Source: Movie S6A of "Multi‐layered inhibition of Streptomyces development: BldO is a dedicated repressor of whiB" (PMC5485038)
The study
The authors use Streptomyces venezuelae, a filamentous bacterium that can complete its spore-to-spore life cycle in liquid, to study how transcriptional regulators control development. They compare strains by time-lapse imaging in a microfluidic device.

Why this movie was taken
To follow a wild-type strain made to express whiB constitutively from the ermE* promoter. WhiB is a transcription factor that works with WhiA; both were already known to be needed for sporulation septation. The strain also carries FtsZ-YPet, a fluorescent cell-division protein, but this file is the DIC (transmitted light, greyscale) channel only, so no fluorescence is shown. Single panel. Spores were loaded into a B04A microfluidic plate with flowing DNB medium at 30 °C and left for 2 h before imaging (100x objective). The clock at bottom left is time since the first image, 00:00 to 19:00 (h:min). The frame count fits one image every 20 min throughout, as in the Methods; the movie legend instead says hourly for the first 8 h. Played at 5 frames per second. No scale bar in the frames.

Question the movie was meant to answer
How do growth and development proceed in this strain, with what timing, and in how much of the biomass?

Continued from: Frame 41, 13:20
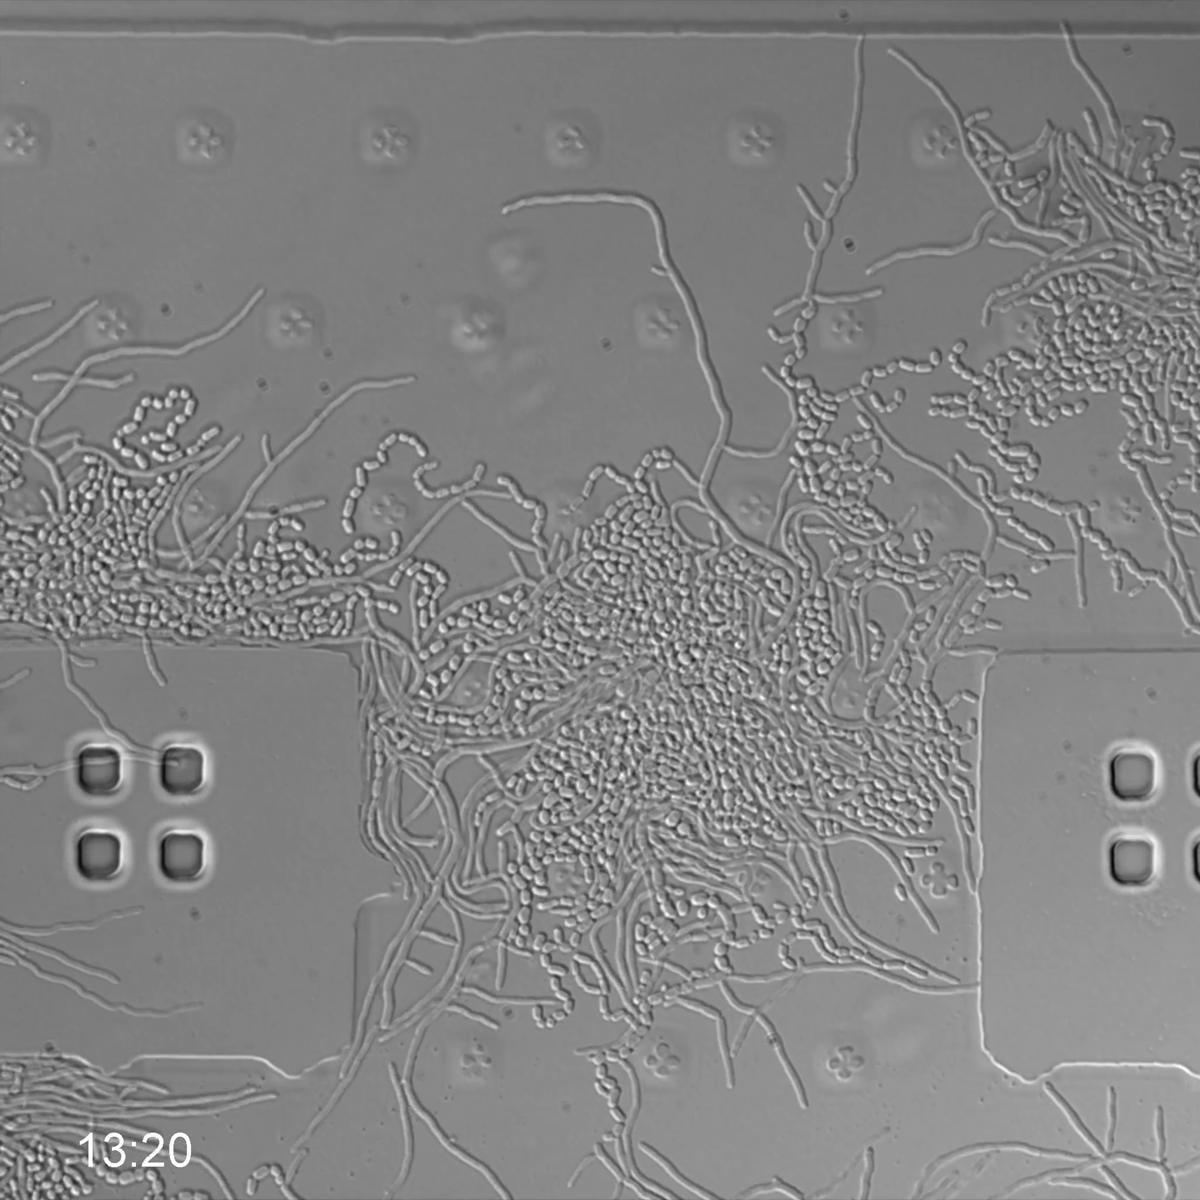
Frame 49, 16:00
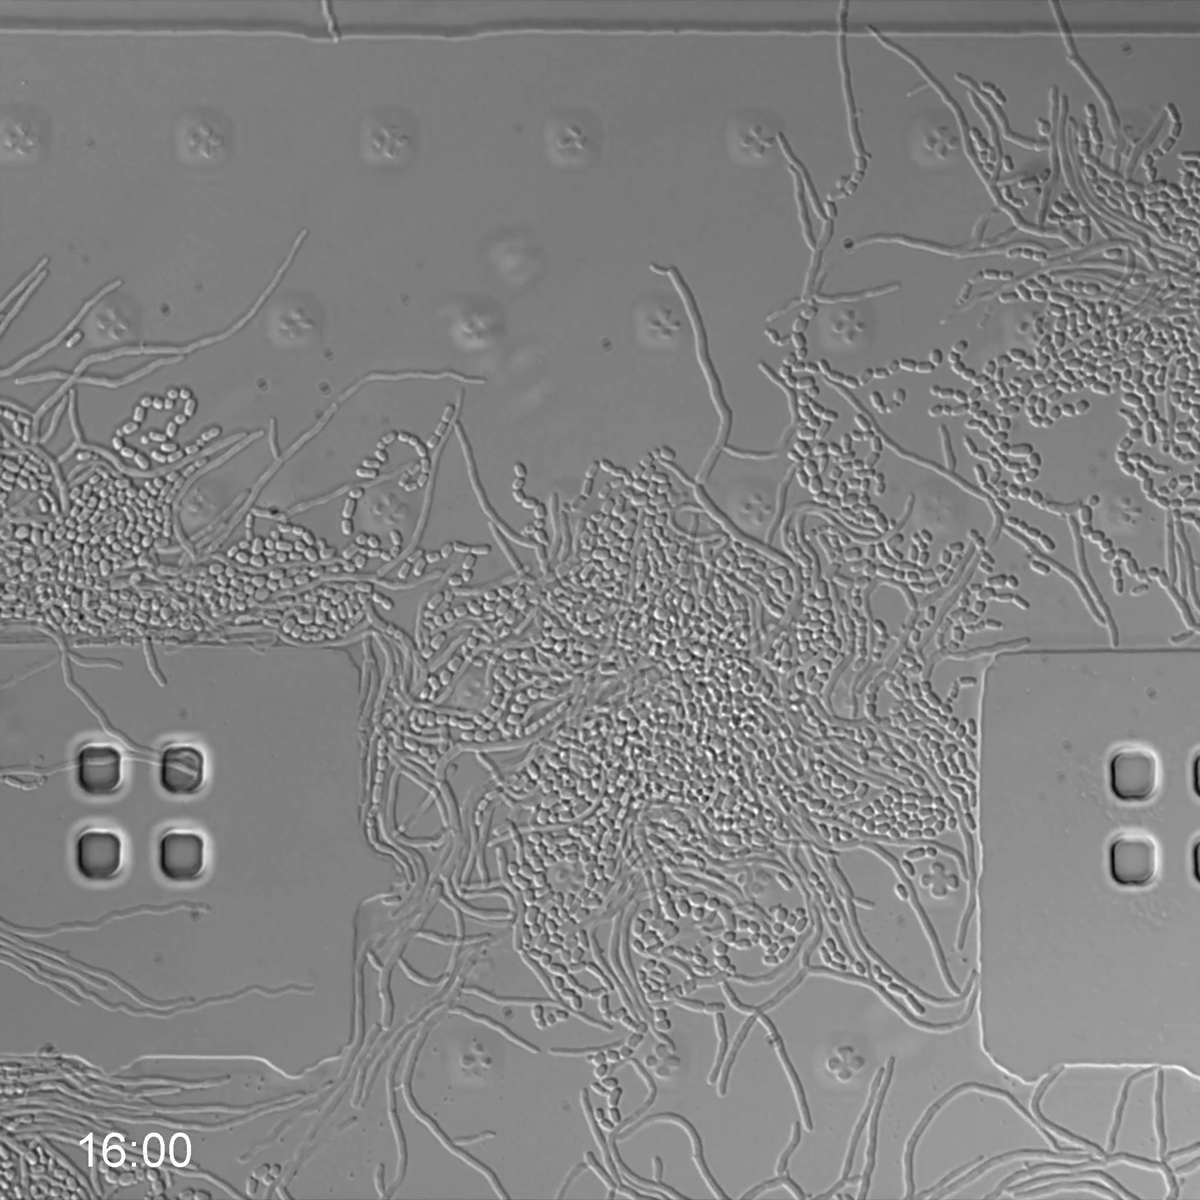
Sporulation continues to reach younger hyphae, and finished chains are beginning to break up. In the right-hand leader, a formerly smooth stretch between its older beaded region and its distal filament is now a short spore-like chain, while the filament on either side stays smooth. The switch is therefore patchy along one filament and does not simply follow age, which supports control by compartment. Below the core, open chains draw into a compact cluster of ovoids. In the looped chain between the left and central colonies, the free end detaches and is rearranged, probably because mature septa separate under flow and crowding.

The bent leader loses its whole distal arm between 14:40 and 15:00, breaking near its lateral bud. After three hours without moving, the arm's tip had already drawn back at 14:40, and in the companion channel the FtsZ ring near its bend had smeared into a streak. That order suggests the arm lost turgor or integrity first and was then washed away. The remainder persists, perhaps sealed by a cross-wall where a ring is still visible.

Left-colony hyphae and several over the left pad still extend, so a vegetative minority persists despite constitutive WhiB. It is shrinking, though: a still-smooth hypha crossing the pad's pillars and another below the core now carry FtsZ ladders in the companion channel.

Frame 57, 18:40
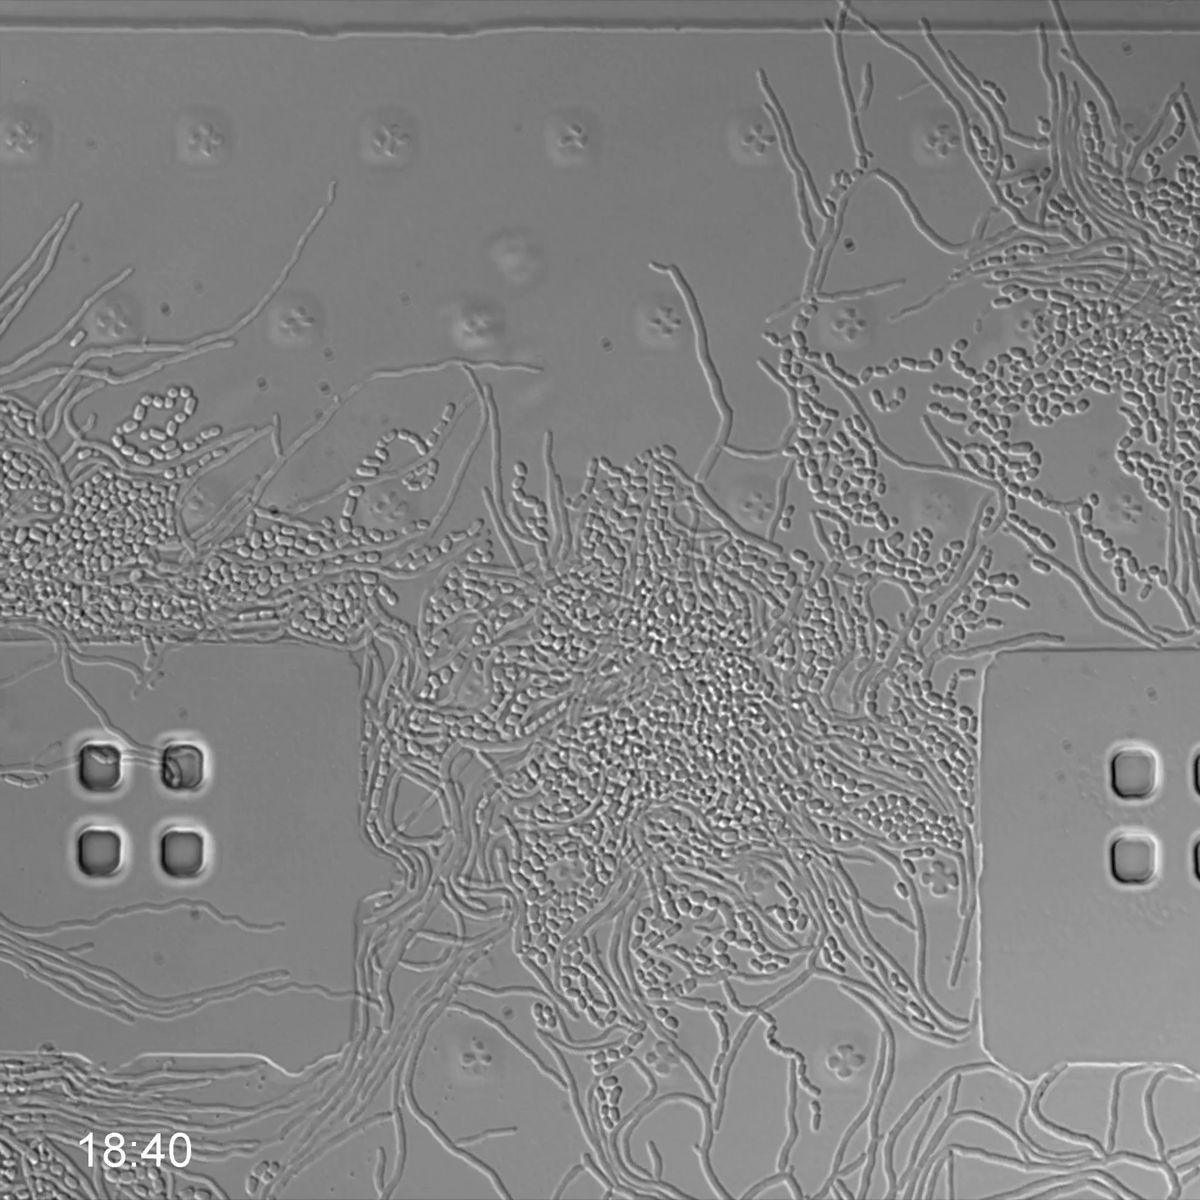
Sporulation is nearing completion in the older biomass, but new hyphae are still converting and a vegetative minority remains. Below the core, a hypha that was smooth at 16:00 is kinking by 17:20 and is now a crooked chain of short compartments. It repeats the first switch in order as well as shape: in the companion FtsZ-YPet channel its ladder was in place by about 14:20, so constriction trailed ring assembly by some three hours. The same septation programme is thus still running about ten hours after the first chains. That spread in timing suggests constitutive WhiB lowers a barrier without setting the moment, perhaps because active WhiA varies between compartments. The left pad is not exempt either: a short hypha at its edge breaks into small compartments at about 17:20, and the one with rings across the pillars bends sharply.

Completed chains change little. The left colony's loop keeps its rounded compartments and shows no germ tubes despite flowing medium, which fits stable spores, though dormancy itself is untested here. The bent leader's remnant neither regrows nor visibly septates and shows only a few isolated FtsZ rings, so it is arrested or dead.

Elsewhere tips still advance: left-colony hyphae, some crossing the left pad, a branch of the right-hand leader and hyphae emerging above the core all lengthen.

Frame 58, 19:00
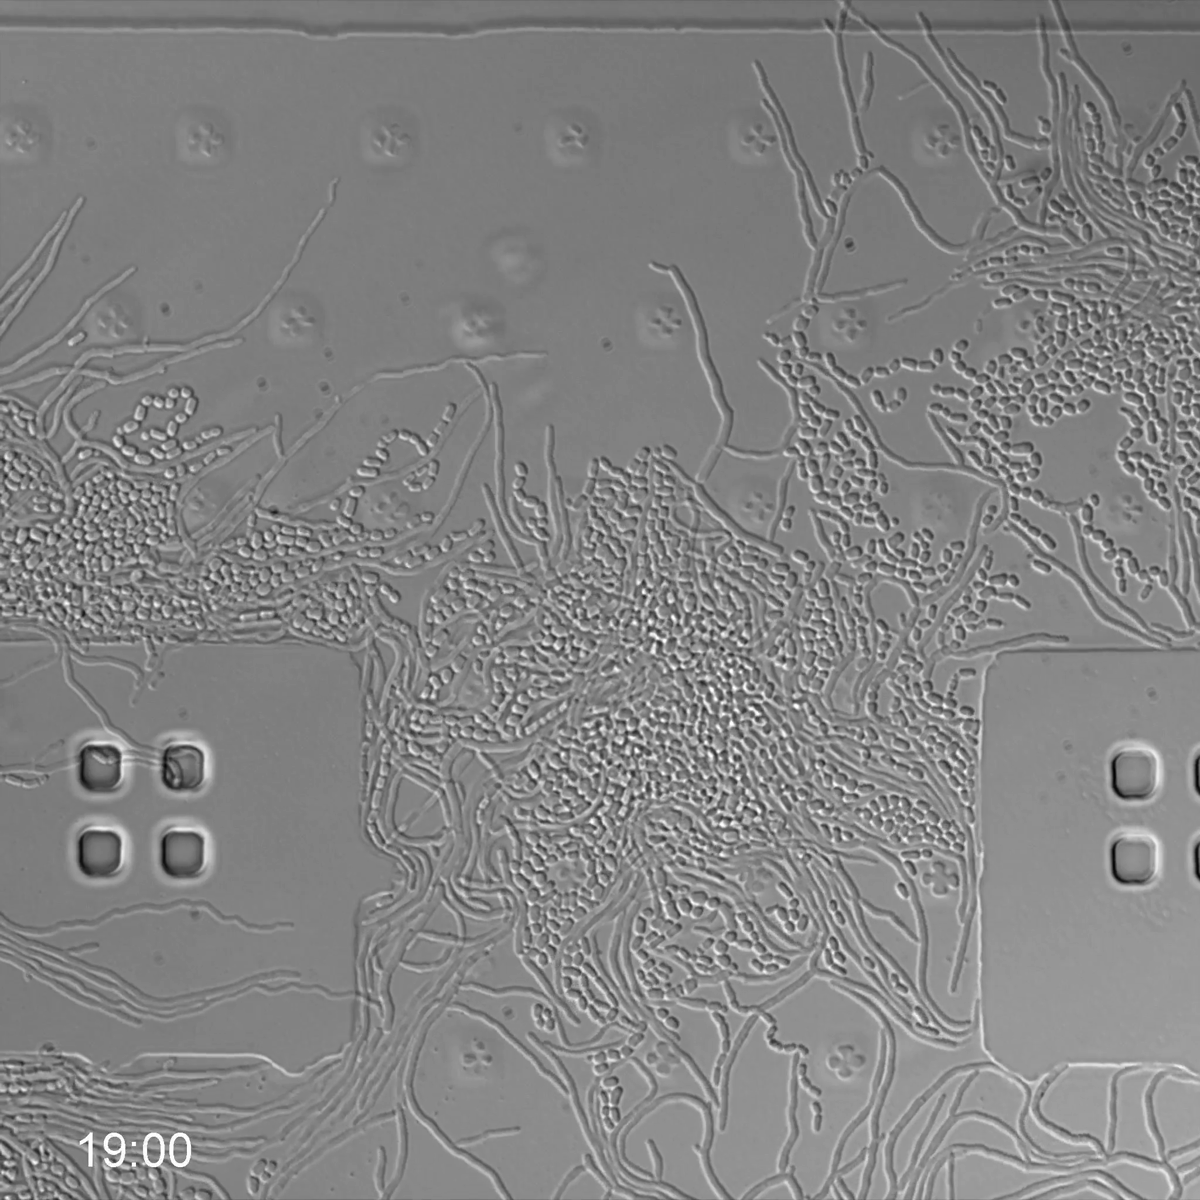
The colony ends in a mixed state, with sporulated biomass mostly static and a vegetative minority still growing slowly. Over these 20 min the loop of rounded chains in the left colony keeps its compartment number and arrangement, and packed regions of the core only shift as blocks. The late crooked chain below the core is still changing: a gap opens between two of its compartments, so it parts there, as the older chains did before it. I see no hypha newly turning into a chain. Smooth hyphae from the left colony, on the left pad and below the core advance by at most about one compartment length, confirming that polar growth persists alongside finished chains.

Over the whole movie, germination and branching came first, sporulation-like constriction began between 07:00 and 07:40, and it then spread through most, but not all, of the biomass. The initial lag and lasting holdouts suggest that the constitutive promoter alone does not set timing. In other work WhiA protein is present throughout growth but occupies its targets mainly at the onset of sporulation (PMC3781837), and neither protein binds without the other (PMC4850268). Active WhiA may therefore be limiting, but uneven *ermE\ output or a threshold WhiB level would also fit. Spore maturity needs a separate test.

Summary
*Streptomyces venezuelae* grows by extending and branching hyphal tips, then uses FtsZ-dependent septa to divide hyphae into spores, under the joint control of WhiA and WhiB. Here, with WhiB constitutive, germ tubes emerged within the first 20–40 min. Lateral branches appeared from 03:00, and a branched mycelium had formed by 05:20. The companion FtsZ-YPet channel of the same field shows ladders of rings in many older hyphae by then, before any shape change. Most hyphae were still smooth at 07:00. By 07:40 all three colonies contained jointed, kinked chains, which is sporulation septation becoming visible. By 10:40 short ovoid compartments packed much of the older mycelium. Compartments then rounded, some chains came apart, and younger hyphae converted in turn, one below the core as late as 16:00–18:40. Other hyphae kept extending and branching to 19:00, and some filaments carried chains beside smooth growing stretches. So WhiB supplied from the start did not prevent vegetative growth; probably another input, such as WhiA activity, or a threshold level of WhiB also decides when each compartment divides.

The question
The movie answers most of this. Timing: germination by 00:20–00:40, branching from 03:00, FtsZ ladders from about 05:00 (companion channel), and constriction from 07:00–07:40. In the paper's wild-type movie, germ tubes appear at 04:00–05:00, ladders at about 14:00–15:00, and only scattered patches have constricted by 27:00. Ring assembly thus follows outgrowth after about five hours here against about ten in wild type, and reaches far more of the biomass. Constitutive *whiA* in the companion movie gives ladders only from about 11:00–12:00, and most hyphae look undivided to 20:00. This favours WhiB as the normally limiting partner, in line with WhiA protein being present throughout growth (PMC3781837). These are single fields with different spore densities, so exact delays are uncertain. Extent here is clear only qualitatively: by 16:00 most of the older biomass is spore-like, with a growing minority of smooth hyphae. Crowding prevents a reliable percentage. Growing tips and continuous flow argue against general starvation as the trigger. Spore maturity is not shown.

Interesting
1. One filament can mix fates. The right-hand leader bears chains (10:40, 16:00) while smooth stretches persist and its tip advances to the chamber edge. Vegetative cross-walls may isolate compartments with different WhiA or WhiB activity. The pattern is fairly certain, the cause a guess. Test: image a membrane dye with a WhiA/WhiB-dependent reporter, and separately an *ermE\ reporter.

2. Tip arrest can occur without a septation programme. The bent leader slows from 08:00, stops by about 11:40, draws back at 14:40 and loses its distal arm by 15:00; its remnant stays smooth and static to 19:00, with only sparse FtsZ rings and never a ladder. The order suggests failing integrity before breakage, so it may be damaged rather than developing. Confidence is low, from one hypha. Test: combine DivIVA and FtsZ fusions with a viability dye, over many hyphae.

3. Hyphae on the left pad look thin and mostly stay smooth and growing while the mycelium beside it sporulates, but the switch is only delayed there: one over the pillars carries an FtsZ ladder by 16:00, and one at the pad edge breaks into compartments at about 17:20. Confinement, altered medium exchange or simply younger age could explain the delay. Confidence is low. Test: compare hyphae of equal age in channels of different height and flow.

